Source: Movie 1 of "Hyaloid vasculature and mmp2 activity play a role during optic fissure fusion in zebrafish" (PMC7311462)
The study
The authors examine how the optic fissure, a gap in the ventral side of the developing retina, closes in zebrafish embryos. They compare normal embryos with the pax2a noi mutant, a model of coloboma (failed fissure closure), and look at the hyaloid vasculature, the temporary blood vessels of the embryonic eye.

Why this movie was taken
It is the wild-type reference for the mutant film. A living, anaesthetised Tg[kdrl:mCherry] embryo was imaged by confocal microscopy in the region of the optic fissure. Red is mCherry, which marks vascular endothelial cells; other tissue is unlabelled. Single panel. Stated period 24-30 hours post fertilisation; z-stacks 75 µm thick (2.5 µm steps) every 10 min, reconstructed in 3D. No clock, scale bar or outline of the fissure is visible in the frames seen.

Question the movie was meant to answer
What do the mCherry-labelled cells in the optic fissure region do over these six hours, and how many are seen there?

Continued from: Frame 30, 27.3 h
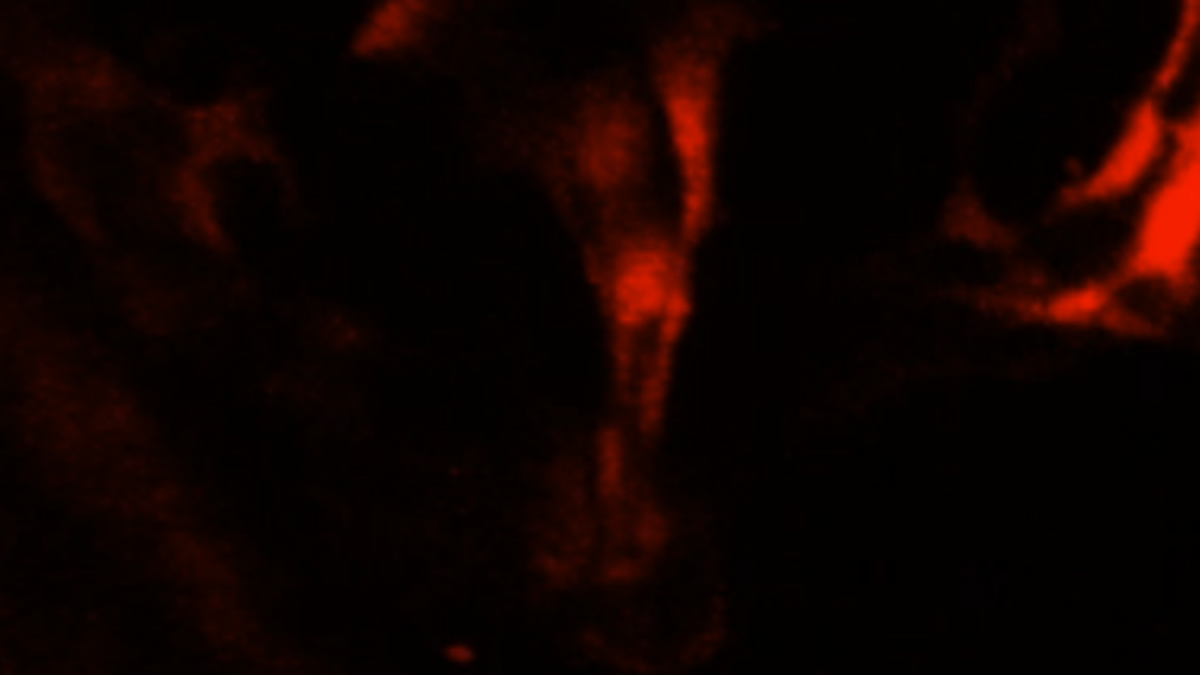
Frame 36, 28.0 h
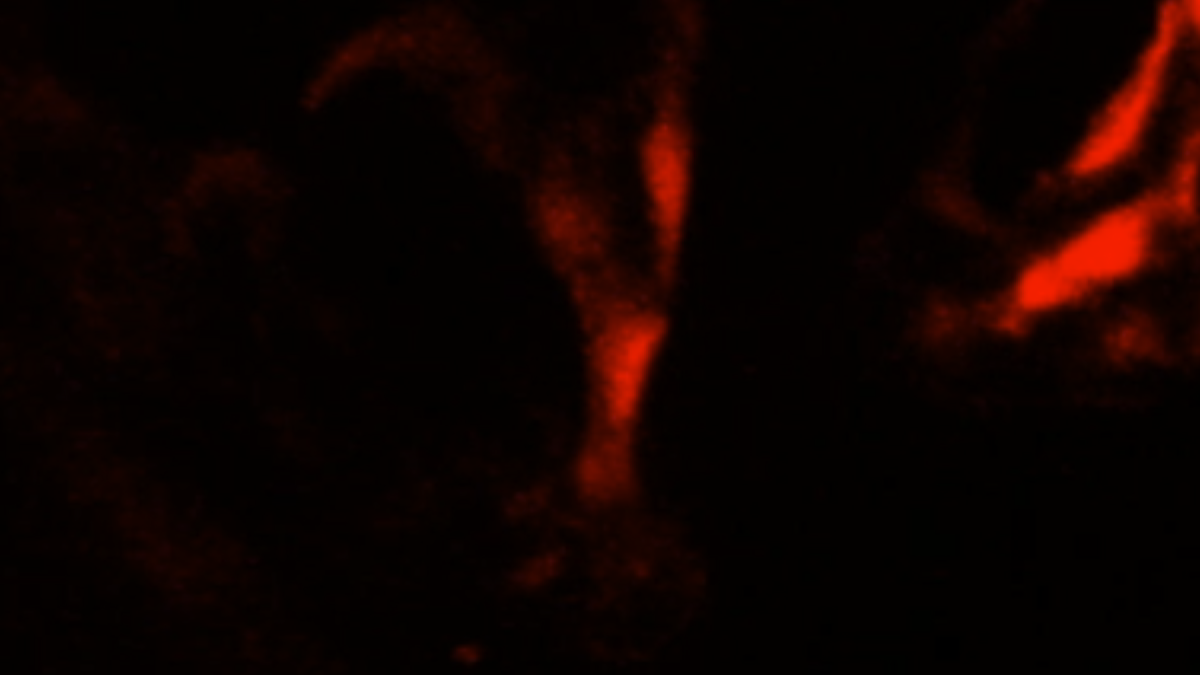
The endothelial cells are moving their bulk down the cord toward the tip without extending it. The cell that had rounded up at the neck first turned angular, with a long strand tapering toward the bulb. It then stretched into a wedge and now fills the neck, which hides the parallel strands. It stayed one body, so the rounding I flagged as possible preparation for division more likely belonged to a shape change during sliding. The outer and inner wall bodies shifted the same way, so some tissue drift probably contributes. The walls still enclose a gap above the neck, but below it the cord looks solid, arguing against a continuous lumen.

The bulb and foot have nearly vanished, through thinning, retraction or depth. Toward the source vessel, a separate patch has become an arch leading faintly to the inner wall, perhaps a joining branch.

Among the opposite periocular cells, one briefly appeared round on a thin bridge, then a single tapered body replaced it. No lasting daughters appeared, and it remains unjoined to the cord.

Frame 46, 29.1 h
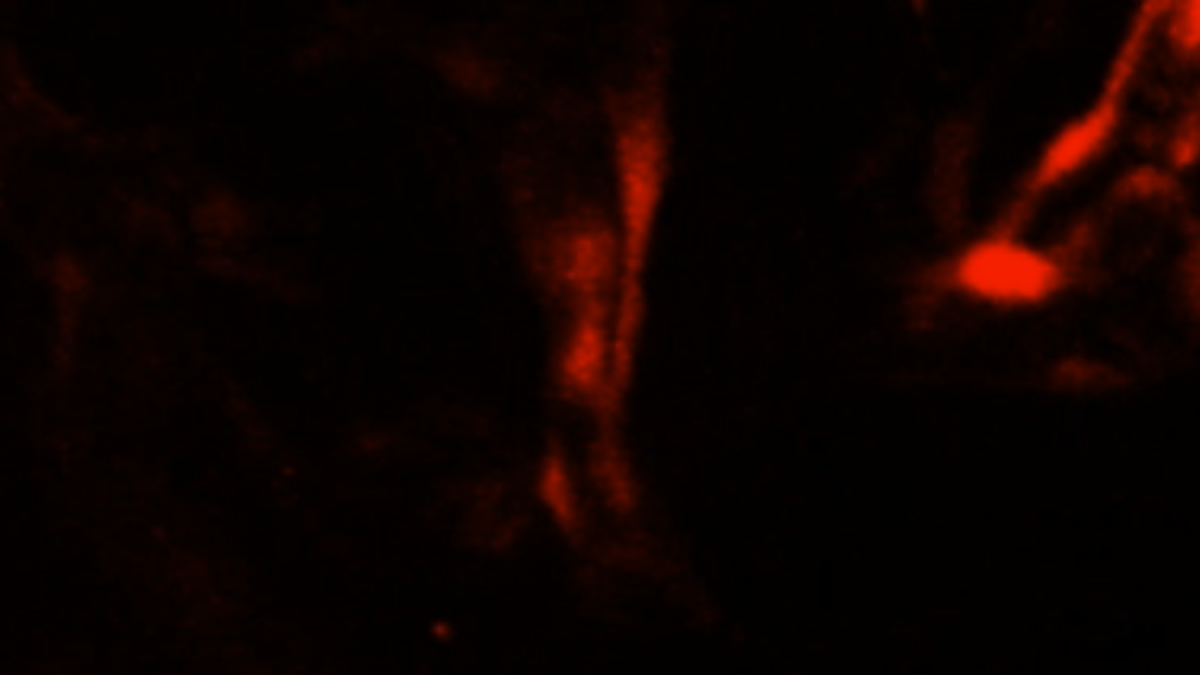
The endothelial cells are trading places along the cord and splaying at its tip. The outer-wall cell sent a thin process to the neck and then filled out along it, while the neck cell's bulk spread back up the inner wall, narrowing the gap between walls to a slit. At the cord's base a lobe bulged out on the neighbour's side; in the last step it stood apart as a spindle beside a dimmer limb running down from the cord, so the distal end now forks around a dark space. The spindle is therefore probably a cell or process splaying from the cord itself, although rotation could also separate it. A faint web beyond it suggests thinly spread cells, so retraction of the foot now looks less likely and the solid lower cord was temporary. The neighbouring cell briefly showed a small ring again.

The source-side arch faded, weakening it as a joining branch. Among the opposite periocular cells, the tapered one quickly compacted and advanced toward the cord beyond any shared drift, then nearly stalled. A bridge to the cell behind it thickened, suggesting a sprout led by this cell, still unjoined to the cord. Two bodies were present before its earlier rounding and two are present now, so division is not shown.

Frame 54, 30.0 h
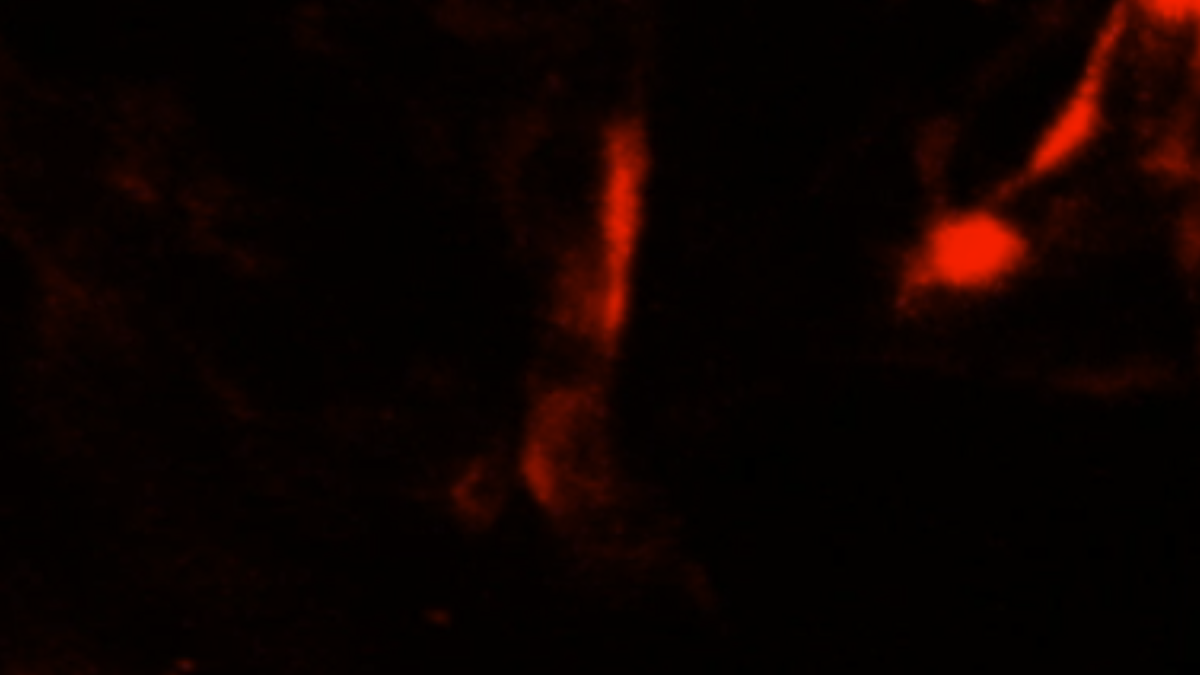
The endothelial cells are still remodelling the cord at its tip rather than lengthening it. Only one new view is available in this interval, so the pace of the change is unknown. In it, the two limbs of the distal fork have joined under a curved roof into a broad pouch, brightest along its inner edge. The spindle that splayed from the cord is now probably the edge of this spread cell or widened vessel end. Above the neck, the outer-wall cell shortened into a dense rod while the inner-wall body dimmed against it, closing the slit, so a continuous lumen remains unproven. The small ring beside the tip has returned without a visible junction, and a faint web still trails beyond the pouch.

The leading periocular cell rounded up and put out a clearer process on its cord side, but moved little beyond shared drift. Its bridge to the cell behind thinned yet held, still fitting a sprout, unjoined to the cord.

Across the six hours, endothelial cells persist in the fissure region and repeatedly change shape and position, with no proven division. Several are present, but overlap and the lack of a nuclear label prevent a firm count.

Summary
In the zebrafish eye, an optic artery and vein enter through the optic fissure (PMC5405983) and build the hyaloid vasculature behind the lens. Fish lacking early hyaloid vessels lose the basement membrane between the fissure margins late, yet no coloboma was reported (PMC7215994), so these vessels probably assist fusion without being essential. The margins are unlabelled, so closure cannot be followed here.

At 24.0 h the cells already form a continuous cord ending in a bent bulb. By 25.1 h the bulb has swung into line, and the cord resolves into two walls around a dark core. At 25.9 h a spindle-shaped body partly fills this core, while the foot cups a compact bulb. Cells or their cytoplasm then shift between the walls and the neck; one body rounds up at 27.3 h and stretches out by 28.0 h without dividing. The tip fades, forks at 29.1 h and forms a dim pouch by 30.0 h. Remodelling therefore dominates over lengthening, and a perfused lumen is never shown. The film holds only 23 distinct images, repeated unevenly, so times are approximate and apparent pauses late on are not evidence of rest.

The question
Partly answered. Endothelial cells occupy the presumed fissure region throughout, stay associated as a cord, and repeatedly change shape and probably position (24.7, 25.9, 27.3 and 30.0 h). Sustained tip advance, division and joining of outside cells are not demonstrated. About three bodies are suggested at 24.0 h and roughly four to six, counting the neighbour, at 25.9 h; fewer are distinct at 30.0 h. These are visible bodies, not nuclei, and overlap and depth affect them, so they give neither a firm count nor a trend. In the companion pax2a mutant film, the labelled cord breaks into separate bodies and fades to a small cluster, whereas here a cord persists. That is one embryo each, with no fissure outline, so the films cannot link cell number to closure.

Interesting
First, gaps between the walls open, fill and reopen (25.1–30.0 h). They first opened at the same step in the cord, its neighbour and a periocular strand, so viewing depth probably contributed. Unstable lumen formation, cells sliding past one another, or an artery and vein lying side by side are also possible. I am fairly sure of the gaps, but unsure of their cause. Junction and apical membrane reporters, artery and vein markers, and a tracer injected into the blood would separate these.

Second, a periocular cell on the side opposite the ring compacts and steps toward the cord at about 28.2 h, then nearly stalls and rounds up by 30.0 h, still tethered to a cell behind. Earlier, around 25.1 h, a very faint, patchy thread spanned most of this gap. The cell may lead a sprout toward the fissure; confidence is moderate for the tether and low for its destination. Longer imaging with a nuclear reporter and photoconversion of that cell would test this.

Third, the cord's tip dims while the periocular cells stay bright, so general bleaching is unlikely. The mutant's cord also dims beside bright periocular cells, so this is not peculiar to normal embryos. Thinning, retraction, reporter loss, greater depth or movement to the edge of the imaged field could explain it; confidence in the cause is low. A membrane-targeted endothelial reporter, deeper stacks and an eye landmark for registration would help.

